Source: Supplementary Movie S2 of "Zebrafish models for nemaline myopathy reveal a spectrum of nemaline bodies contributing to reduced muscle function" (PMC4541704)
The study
Nemaline myopathy is a congenital muscle disease defined by rod-shaped (nemaline) bodies in muscle. The authors make zebrafish that overexpress or lack skeletal muscle actin, or lack nebulin, and examine where the bodies come from and how they relate to muscle weakness.

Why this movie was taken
It is part of the live imaging of the line Tg(ACTA1 D286G-eGFP)high, which strongly expresses human skeletal muscle α-actin carrying the dominant D286G disease mutation, fused to eGFP. Green therefore reports the mutant actin; the paper calls bright rods in this line nemaline bodies. Single panel, lateral view of muscle, anterior to the left; the myosepta are the sites where muscle fibres attach. Each frame is a maximum projection of a confocal stack. The caption says filming starts at 54 hours post-fertilization (a related figure gives 56 to 71 h). The printed clock runs 0 to 890 min over 90 frames, about 10 min per frame, although the caption says 30 min. No scale bar.

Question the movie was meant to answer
How do the position, shape and number of structures containing mutant actin behave over time in living muscle?

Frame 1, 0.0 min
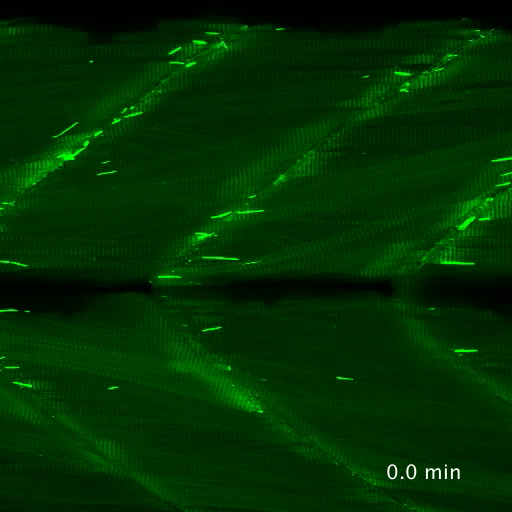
The fish's trunk muscle is built from chevron-shaped blocks. Within each block, elongated fibres run roughly head to tail and anchor at both ends to the oblique, collagen-rich myosepta, with the horizontal septum probably lying in the unlabelled gap between the dorsal and ventral halves. Normally, actin thin filaments anchored at Z-discs slide past myosin to shorten each sarcomere, and the fibre ends pass that force to the myosepta.

Here the fibres carry D286G actin-eGFP, a mutation predicted from other work to change the contact between actin subunits and hinder myosin binding (PMC3447773). Even so, fine cross-striations across most fibres show that mutant actin enters the sarcomeric lattice, as it does in mice (PMC3235150), so the myofibrils remain ordered at this scale.

A fraction of the mutant actin is already concentrated in bright rods, the nemaline bodies, mostly aligned with the fibre axis and about three times as numerous dorsally as ventrally. They cluster along the myosepta, with a few farther inside the fibres, and irregular dense deposits sit on the anterior and posterior dorsal myosepta. Striated signal also strengthens toward many fibre ends, so mutant actin is enriched there, perhaps because sarcomeres are being added or because load or protein turnover differs. One image cannot show whether rods form at the ends or arrive there. The film can test whether they move, lengthen, break up or multiply, bearing in mind that projection stacks fibres from different depths.

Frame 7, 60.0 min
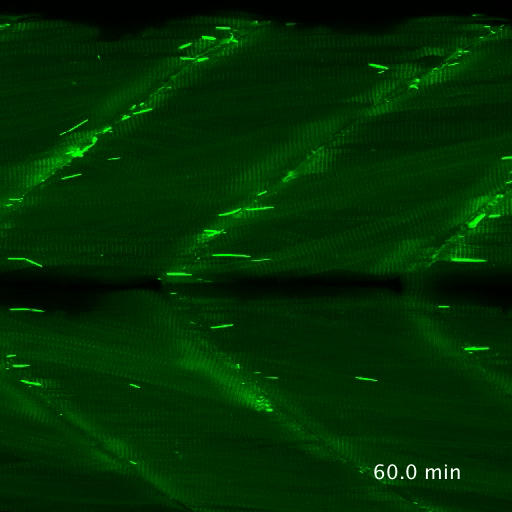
Nemaline bodies are already growing, and some are mobile inside the fibres, while those crowded along the myosepta mostly hold position. Growth is clearest ventrally: a stub beside the posterior myoseptum, just below the unlabelled gap, roughly doubles in length, and specks along the middle and anterior ventral myosepta become short rods. Mutant actin is therefore probably still joining these bodies at the fibre ends.

The whole block drifts slightly, but individual rods move relative to their neighbours. In a dorsal block, one of two adjacent mid-fibre rods leaves its partner after about 30 min and slides anteriorly, toward the next myoseptum. Another rod moves anteriorly away from its myoseptum into the fibre interior, while two ventral rods shift modestly posteriorly. Rods near myosepta therefore need not stay there, and location alone cannot reveal where they formed.

Long pauses and opposing directions argue against bulk flow. Pushing between contracting myofibrils and motor-driven transport are both possible, but no contraction is visible, and zebrafish are usually anaesthetised with tricaine, which prevents contraction, for long imaging (PMC4526548). Striations persist, so nearby sarcomeres need not visibly break down for rods to move.

In the anterior ventral block, just below the gap, two end-to-end segments read as one rod by 20 min. They may have joined or grown together, but projection overlap could look the same.

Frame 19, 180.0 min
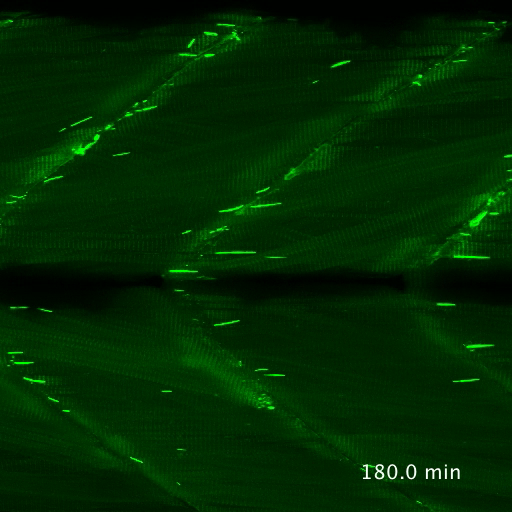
Nemaline bodies are growing and increasing in number as well as moving. Growth is strongest ventrally: two new short rods appear along the anterior myoseptum after about 100 min, others at the anterior and middle myosepta nearly double, and the posterior stub just below the unlabelled gap lengthens by about two-thirds. Elongated bodies in the ventral half rise from about 9 to 15, while the dorsal number hardly changes and dorsal rods lengthen only slightly. The spacing between myosepta is steady, so tissue stretch does not explain this. The bodies are probably adding mutant actin, though a change in tilt or focus could contribute.

Movement still comes in bursts. A ventral mid-fibre rod holds until about 100 min, then advances posteriorly in uneven steps, tilting as it goes, and ends close to the next myoseptum; a smaller ventral rod makes one shorter posterior move and stops. The large dorsal rod stalls after sliding anteriorly, and a separate small body that it had overtaken now moves anteriorly past it. So rods lying mid-fibre can reach fibre ends, while by 160 min one leaves a dorsal myoseptal cluster anteriorly.

The pair I read as possibly joined now has a widening gap, so it either broke or only overlapped. The bent dorsal rod leaves the imaged field anteriorly at about 120 min.

At the middle dorsal myoseptum, mutant actin outlines a rounded, paler-centred bulb that widens at the end of a striated fibre.

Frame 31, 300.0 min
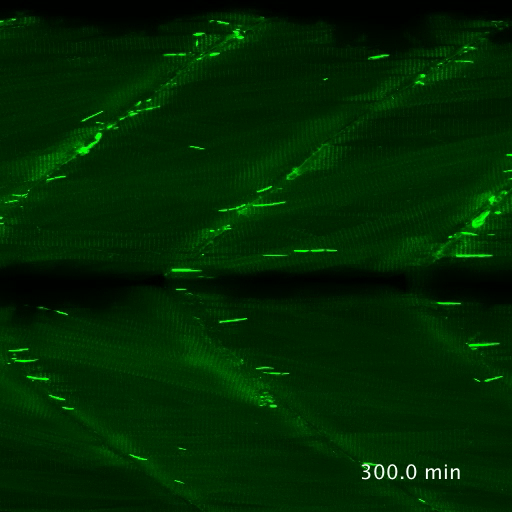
Nemaline bodies are now breaking up, so their number can rise without new ones forming. In the dorsal block, the long rod above the unlabelled gap holds until about 200 min, then shoots posteriorly, slows and stops by about 280 min. On the way it notches, then separates into three end-to-end pieces with almost unchanged total length. A ventral rod near its myoseptum kinks by 200 min and ends as two pieces. Bending by surrounding myofibrils could snap these stiff actin bundles, but the force is not seen, and active severing is possible.

Movement is reversible: the large dorsal rod, which earlier slid anteriorly, moves posteriorly at about 240–280 min, as a rod anterior to it in the same block travels farther and changes tilt. At about 250 min, a small piece anterior to a tilted rod near the anterior dorsal myoseptum is lost from there, and a similar piece appears between that rod and the myoseptum; it probably slipped past. The thin rod beside the fragmenting one barely moves, which favours local forces over bulk flow.

Rods along the myosepta mostly stay put, and several ventral ones lengthen further. At the same time a new compact, rounded deposit brightens on the posterior dorsal myoseptum, and the elongated body below it becomes thicker and paler in the centre. Mutant actin is therefore gathering into globular deposits while rods fragment. One small ventral mid-fibre rod disappears, its fate unclear.

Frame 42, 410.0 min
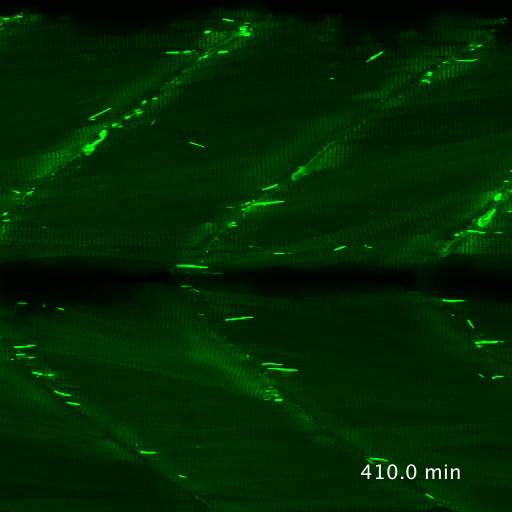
Breakage of nemaline bodies now separates and disperses the pieces, and whole rods begin to disappear. In the dorsal rod already split in three, the anterior piece lags at 320 min, travels anteriorly, then fades almost completely by 410 min, while the other two shift slightly posteriorly, bend at their joint and part by 370 min. The posterior-most piece divides and shrinks to dots. A ventral rod near the posterior myoseptum also kinks and shortens into pieces. Near the anterior dorsal myoseptum, a long bright rod dims sharply within 10 min of 300 min and is gone by 340 min, although its neighbours stay bright; disassembly is probable, loss from focus possible.

Two candidate new bodies appear, both steeply tilted to the fibres. One, beside the posterior ventral myoseptum, is a dot at 340 min and a short rod by 410 min. The other emerges at about 340 min close to where the bright dorsal rod vanished, so released actin or a remnant might seed it. Rotation into view could look similar.

By 310–330 min, a small separate piece meets the anterior tip of the tilted rod at the anterior dorsal myoseptum, making a V without visible folding.

In the posterior-most dorsal block, a long rod slides posteriorly and exits the field within 40 min. The rounded deposits on the dorsal myosepta keep gaining mutant actin, and the elongated posterior one now has a clear pale centre. Striations persist.

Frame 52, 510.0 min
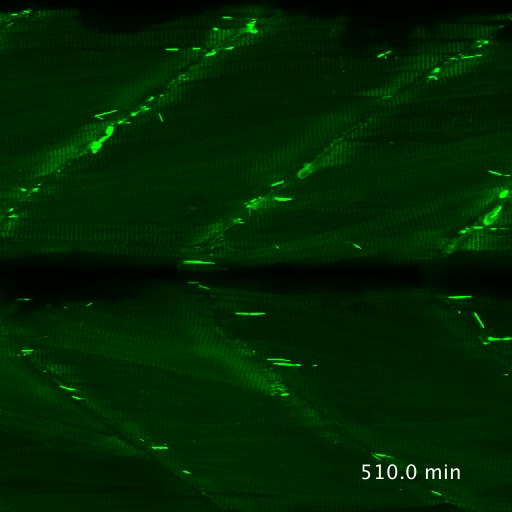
Nemaline bodies are now turning over: some lengthen while others break down. The steeply tilted candidate beside the posterior ventral myoseptum nearly doubles in length at nearly constant angle, so continued actin assembly now looks likelier than rotation into view. The second tilted speck, just posterior to the anterior dorsal myoseptum, pivots between 410 and 430 min and becomes a short rod.

Elsewhere, rods fail. The fragments at the posterior ventral myoseptum scatter and dim until one dot remains. In the block behind the middle dorsal myoseptum, the dots shed from the fragmented rod disappear by about 480 min; in the block ahead of it, a thin mid-fibre rod drops to a dot between 470 and 480 min and then fades. At the anterior ventral myoseptum, one rod compacts to a dot by 450 min and another lifts off and fades by 500 min. A dorsal rod near the top of the block hooks by 430 min, which fits bending. Between 480 and 500 min, a long rod at the middle dorsal myoseptum loses its anterior half, and at 510 min a ventral one has shed a tip posteriorly, so even anchored-looking rods can break.

Meanwhile the irregular deposit on the anterior dorsal myoseptum swells and becomes more rounded, so mutant actin accumulates there as free rods are lost. Striations persist.

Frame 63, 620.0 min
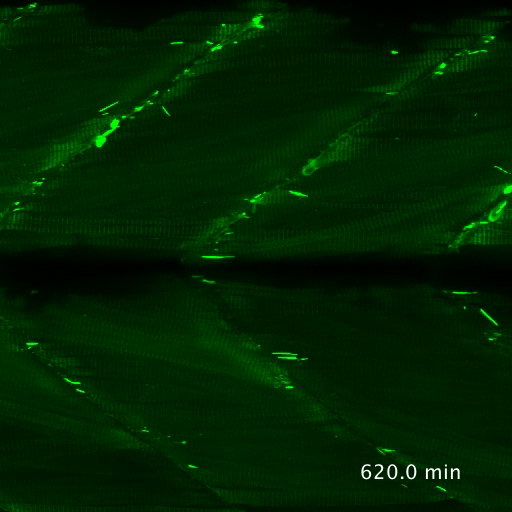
Nemaline bodies are now being lost quickly as well as fragmenting. The ventral mid-fibre rod nearest the unlabelled gap slides anteriorly by about half its length, stays bright and full length through 560 min, is a small dot at 570 min and is gone by 600 min. Steady subunit loss from the ends should shorten it gradually, so this looks more like sudden collapse, perhaps after severing, or ejection from the imaged depth. Other sudden losses follow the same pattern: a long rod at the posterior ventral myoseptum leaves only a dim stub between 520 and 530 min, a short one at the middle dorsal myoseptum vanishes between 560 and 570 min, and one at the anterior ventral myoseptum goes between 600 and 620 min, leaving specks nearby. The hooked dorsal rod compacts to a dot. At the V-shaped pair, the short arm separates and shrinks to a small piece, while the long arm stays straight.

Growth continues alongside. Both steeply tilted newer bodies lengthen by about a third, the posterior ventral one turning slightly toward the fibre axis. The long rod just above the gap holds until about 560 min, then slides posteriorly by less than half its length, so a long stay beside a myoseptum need not mean permanent attachment.

The anterior dorsal deposit resolves into two rounded lobes and keeps brightening, so elongated bodies decline while myoseptal deposits do not. Nearby striations persist.

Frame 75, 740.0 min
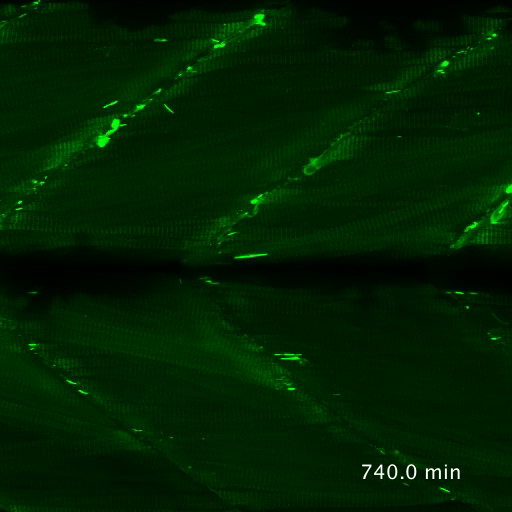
Loss of nemaline bodies continues to outpace growth. The steeply tilted posterior ventral body, the clearest candidate for new assembly, stays strong until about 680 min, then turns, shifts posteriorly to the edge of the imaged field and is only a faint curved thread by 740 min. Part may simply have left view, but the dimming suggests that recent growth gave it no lasting stability. A rod just posterior to the middle dorsal myoseptum drops to a faint remnant between 640 and 660 min, then disappears. Sudden collapse is likely, though loss from the imaged depth remains possible. By contrast, the rod just anterior to the anterior dorsal myoseptum shortens gradually, better fitting subunit loss from its ends or repeated shedding.

In the posterior ventral block, a long rod beside the gap breaks into end-to-end pieces by about 710 min. The dorsal rod above the gap creeps posteriorly about one body length, tilting slightly but staying intact, so movement need not be abrupt.

The rounded deposits at the anterior and middle dorsal myosepta grow denser, and from one anterior lobe a short rod now projects posteriorly along the fibre axis. Deposits may therefore seed rods as well as receive their actin. Striations persist at similar strength, so general bleaching does not explain the losses.

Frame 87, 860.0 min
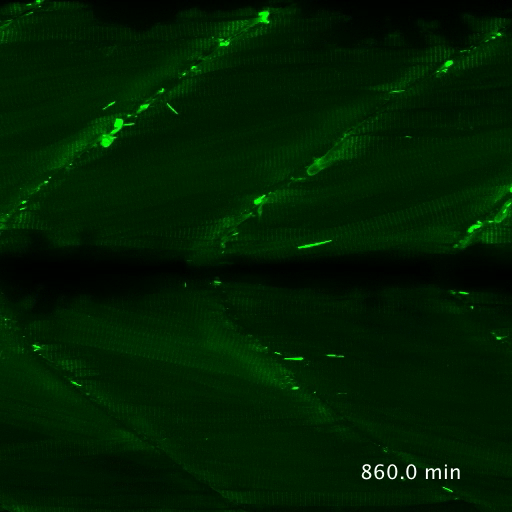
Movement and breakage still reshape the nemaline bodies. The long dorsal rod just above the unlabelled gap glides steadily posteriorly for about two body lengths until 800 min, then stops. It keeps its length and tilts further toward the local fibre direction, probably guided by the spaces between myofibrils. So sustained travel does not necessarily break a rod, though it cannot distinguish repeated pushes from motor transport.

Two parallel ventral rods behave differently side by side. One stays at the myoseptum; its partner, already divided into end-to-end segments, departs between 800 and 820 min, leaving its anterior segment behind as a dot, and the two posterior segments come to rest together by about 840 min. A joint between segments was probably the weak point.

Loss continues among small bodies: the faint curved thread disappears, several ventral specks fade, and a small dorsal rod vanishes, through disassembly or loss from the imaged depth. The steeply tilted dorsal body now barely changes in length.

The anterior dorsal deposits gain mutant actin fastest of all in this interval, and the rod projecting from one of them lengthens along the fibre axis. Globular deposits are thus a growing store of mutant actin as free rods disappear. Nearby striations persist.

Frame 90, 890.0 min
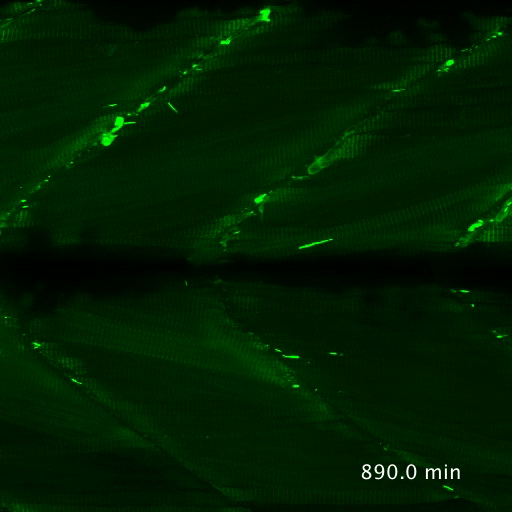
The nemaline bodies are still being reoriented and lost as filming ends, though most rods hold position. The small rod just anterior to the anterior dorsal myoseptum stays tilted through 880 min, then swings nearly parallel to the fibre axis by 890 min. It rocked between shallow and steep angles earlier, so this may be another reversible tilt; what pushes it is not visible. The long dorsal rod above the gap remains stopped and intact.

At the gap-side end of the middle ventral myoseptum, a short body dims over about 20 min to faint specks, better fitting disassembly than a sudden jump, though loss of focus could contribute. The freed ventral rod piece also shortens and dims, and the steeply tilted dorsal body no longer visibly lengthens. The rounded deposits on the anterior dorsal myoseptum remain bright, one with its projecting rod.

Over 890 min, then, rods moved, grew, broke and disappeared while globular deposits built up at the dorsal myosepta and nearby striations persisted. Both visible number and location therefore reflect turnover and transport, so neither alone reveals where rods form or how weak the fibre is.

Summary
Fish trunk muscle fibres contract between myosepta, and D286G actin-eGFP in them is divided between ordered sarcomeres, seen as striations, and dense nemaline bodies. At 0 min, rods cluster along the myosepta, with a few deeper in the fibres. By 60 min some slide along fibres in bursts and in both directions, under forces the film does not show. By 180 min new short rods have appeared and lengthened along the ventral myosepta. From about 200 min rods bend and break, and one dorsal rod splits into three pieces that part by 370 min. Two tilted bodies appear at about 340 min and lengthen to 620 min, while others shrink or vanish, often within 10 min. Elongated bodies are in clear decline by 620 min, yet one long dorsal rod glides intact until about 800 min. As rods fragment, rounded deposits form and swell on the dorsal myosepta: signal in the largest rises about 2.5-fold relative to the muscle. By 890 min few free rods remain, especially ventrally. Striations persist beside these changes, so the sarcomere lattice survives at this resolution while the aggregates turn over, through assembly, breakage and probably disassembly.

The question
The movie answers this clearly for behaviour, partly for number and origin. Position changes: a ventral mid-fibre rod reaches the posterior myoseptum between 0 and 180 min, and the long dorsal rod leaves its myoseptum from about 560 min and stops at 800 min. Shape changes through lengthening (strongest from 0 to 300 min ventrally, where one stub grows over fourfold), bending and breakage (from 200 min), and rounding into globular deposits at the dorsal myosepta (from about 180 min). Number rises, then falls: elongated bodies in the ventral half go from about 7 to 15 by 180 min and to 4 by 890 min, and dorsal ones fall from about 22 to between 9 and 16. Projection, slow drift and loss at the field edge leave some disappearances ambiguous. Rods already exist at 0 min; the companion film of this line from 30 h is captioned as showing them form at the myosepta. Weakness is not measured.

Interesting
1. Some dorsal myoseptal deposits become rounded or hollow-looking, outlined by mutant actin; one fibre-end bulb has a pale centre by 180 min and another body by about 400 min. Compact deposits also form at dorsal myosepta in the companion film of wild-type actin-eGFP, so they may reflect excess actin rather than D286G. They could be distorted fibre ends, actin-coated compartments or merged rods. I am confident of the shape, unsure of its nature. Membrane and lysosome markers, followed by correlative electron microscopy, would separate these.

2. A body behind the anterior dorsal myoseptum appears close to where a bright rod dissolved within about 30 min, then lengthens while steeply tilted to the fibres and stays tilted to 890 min. Rod growth may not need myofibrils as a template, and released actin may be reused. I am moderately sure it grew; rotation into view could contribute. Full z-stacks and photoconvertible mutant actin would show where subunits come from and add.

3. Some rods fail abruptly, such as the ventral mid-fibre rod, reduced to a dot between 560 and 570 min, while others shorten gradually. Severing and subunit loss may remove rods by different routes. I have low confidence, given depth loss. Faster volumetric imaging with and without a contraction blocker, plus cofilin or autophagy inhibition, would test this.

